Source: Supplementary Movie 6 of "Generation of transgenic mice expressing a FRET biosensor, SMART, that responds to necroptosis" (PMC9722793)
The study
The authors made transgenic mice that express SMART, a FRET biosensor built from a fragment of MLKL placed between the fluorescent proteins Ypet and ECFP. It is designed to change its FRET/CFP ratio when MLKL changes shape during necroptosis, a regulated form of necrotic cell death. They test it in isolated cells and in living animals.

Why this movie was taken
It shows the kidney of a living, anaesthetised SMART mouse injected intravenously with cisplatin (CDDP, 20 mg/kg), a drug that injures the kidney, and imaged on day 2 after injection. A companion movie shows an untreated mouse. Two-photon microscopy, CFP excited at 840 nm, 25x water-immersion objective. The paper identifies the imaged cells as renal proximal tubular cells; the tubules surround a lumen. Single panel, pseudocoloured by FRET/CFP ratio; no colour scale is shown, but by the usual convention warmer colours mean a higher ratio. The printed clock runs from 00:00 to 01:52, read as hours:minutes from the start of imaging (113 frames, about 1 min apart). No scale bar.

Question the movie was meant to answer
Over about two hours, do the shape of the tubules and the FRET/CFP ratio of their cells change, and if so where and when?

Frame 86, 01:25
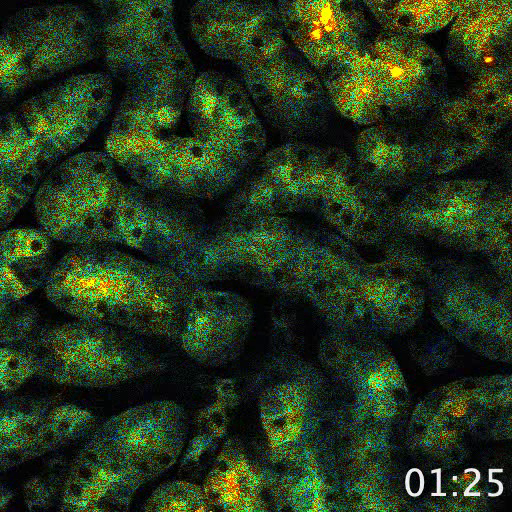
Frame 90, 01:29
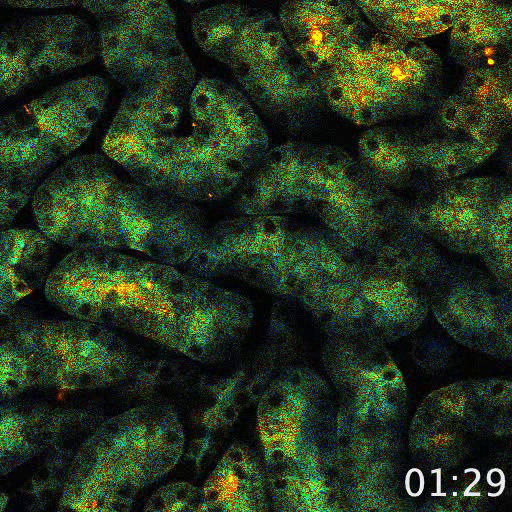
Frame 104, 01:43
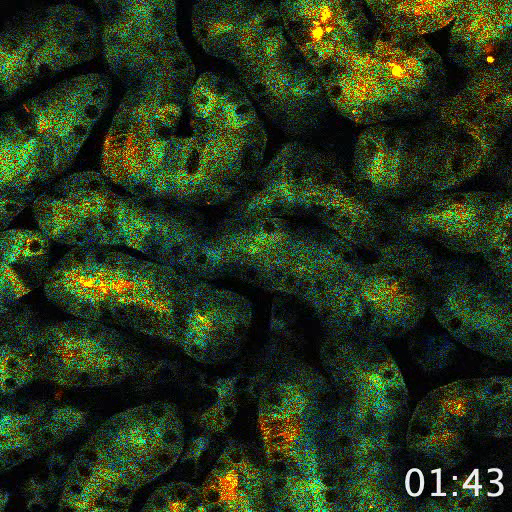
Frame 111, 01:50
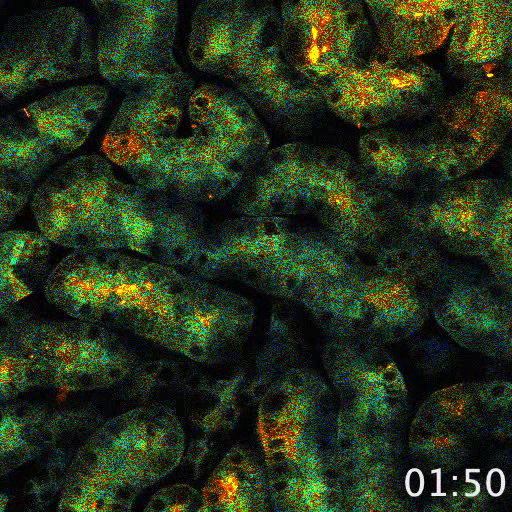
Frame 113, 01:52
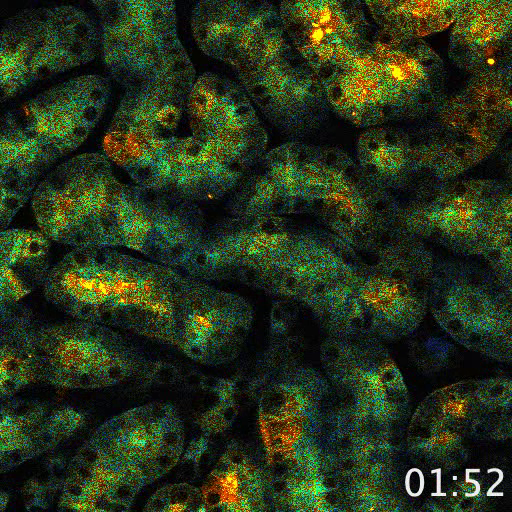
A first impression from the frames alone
One or two epithelial cells switch to a high FRET/CFP ratio while touching neighbours stay low. Seen: the bend cells begin to warm around 01:25-01:29 and are strongly warm by 01:43-01:52. The edge against low-ratio neighbours is sharp, a dark nucleus lies inside, and the signal reaches the basal border at more than one depth. A cell on the non-adjacent opposite limb starts at about 01:50. Inference: the decision is made cell by cell, with no travelling front, as threshold-like MLKL activation would be. The switch takes tens of minutes, so its kinetics can be read in a living kidney. Altered biosensor chemistry (pH, proteolysis, donor loss) is not excluded.

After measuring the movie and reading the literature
Single kidney tubule cells warm beside unchanged neighbours
Two days after cisplatin, one kidney tubule cell (or a touching pair) raises a necroptosis sensor's signal over about half an hour while two touching neighbours barely change, but this is the very cell the paper plots, and it is one of eleven patches I measured warming late in this movie.

What would settle the cause is missing: no raw CFP/FRET channels, no death endpoint or phospho-stain in this cell, and no second cisplatin movie. The MLKL reading also has a result against it, since the averaged ratio rises in cisplatin-treated Mlkl-/- mice.

What is seen is clear for one place. A cell, or touching pair, at the outer bend of a tubule stays flat for over an hour, leaves baseline at about frame 91 and rises from 0.19 to 0.49 in colour index, 10-90% in about 29 min. Two of two touching neighbour regions change by 0.05, within their noise, though both are dim. The warm area does not grow (1473 to 1514 pixels) and the ring around it stays at +0.01. The opposite limb warms only in the last few frames. The limb between them also warms slightly at the end (+0.07), so independence of the two sites is not established.

The untreated kidney shows no such rise (maximum 0.09 in 300 discs). A bend-sized rise injected there is detected 40 of 40 times, a half-sized one 32 of 40.

The cell is not alone. I measured ten further patches. By eye only 3 of the 11 are cell-shaped to the basal border; five lie along tubule midlines. Of nine that could be judged, seven kept their size and two grew about 20%. With no selection, 15 of 917 squares rise more than anything in the control, 11 of them after frame 85 and 4 earlier. A shared late stress is therefore a serious rival. Cisplatin lowers peritubular perfusion and the authors suspect ischaemia in their ileum movie.

'Threshold-like' is not shown: the rise is slow and the cell began warmer than its neighbours.

The finding is in the paper. Fig. 6b marks this cell, Fig. 6c plots it, and the text says responding cells are few. Fig. 6c, read by eye, gives CFP down about 35% with FRET emission flat or lower: FRET with leakage, or donor loss. A necroptotic macrophage in Movie 1 also warms, then dims.

I put RIPK3-dependent signalling in the bend cell at about 50%, inferred from tubule averages in Ripk3-/- mice and pRIPK3 staining in other animals. What remains beyond the paper is small: neighbour and edge measurements on one cell, and a late clustering in one movie.

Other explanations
1. Shared late stress of the exteriorised, suction-held kidney (ischaemia, anaesthesia, laser), about 30%; may act through RIPK3. For: 11 of 15 unselected squares above control rise after frame 85; tissue-wide +0.042; right limb warms; cisplatin itself reduces peritubular perfusion (PMC12128961); authors blame ischaemia in ligated ileum. Against: 4 of 15 rise early; the untreated kidney, imaged longer, does not.
2. Altered sensor chemistry or donor loss in a dying cell, about 15% alone. For: FRET emission does not rise; the bend cell and (278,432) dim to 0.68-0.69 of display value. Against: 8 of 11 regions stay at 0.83-1.06 and one brightens to 1.53, though display value is not CFP. Acidification should lower rather than raise a YPet/ECFP ratio (general knowledge).
3. Autofluorescence entering the FRET channel, about 3%: some tubules are autofluorescent 48 h after cisplatin (PMC12128961). Against for the bend cell: FRET emission does not increase. May matter for midline patches.
4. Focus, drift or display artefact, about 2%: same nucleus, outline and border; no saturation.
5. Spread between cells: not seen leaving the bend cell (1 of 1). Against my reading: (278,432) and (389,293) grew about 20%; distance against onset difference rho 0.23, p 0.07, 11 regions, inconclusive.

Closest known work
PMC9722793 (source, opened): nearest; same cell, trace and interpretation. Left over: neighbour quantification, edge stability, and late timing of other patches.
PMC6203740 (opened, passages): SMART in cultured single cells, ratio rise tied to RIPK3/MLKL; not kidney.
PMC8292346 (opened, passages): tubular necrosis described as synchronised, ferroptosis as propagating; contrast with the isolated cell here; no live single-cell sensor in the passages read.
PMC10362041 (opened, passages): intravital ischaemic kidney, injury propagates along the nephron over days; no necroptosis sensor.
PMC12128961 (opened, passages): cisplatin kidney with falling peritubular perfusion and autofluorescent tubules at 48 h; supports two rivals, no FRET sensor.

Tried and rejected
Rejected as full explanations: drift, saturation, near-duplicate frames (two pairs, none in 81-113), whole-field recolouring. Contiguous spread from the bend cell: not seen. My earlier wording 'quiet tissue between' bend and opposite limb: withdrawn, as the right limb warms slightly. 'All patches have fixed borders': not supported (7 of 9 judged). 'Single cells across the field': not supported (3 of 11 cell-shaped). Field-wide wave: inconclusive, p 0.07. Summed RGB as CFP: not used, hue-dependent. Logistic fits for truncated or flat traces: discarded. Searches for FRET pH artefacts and kidney FRET imaging gave nothing comparable.

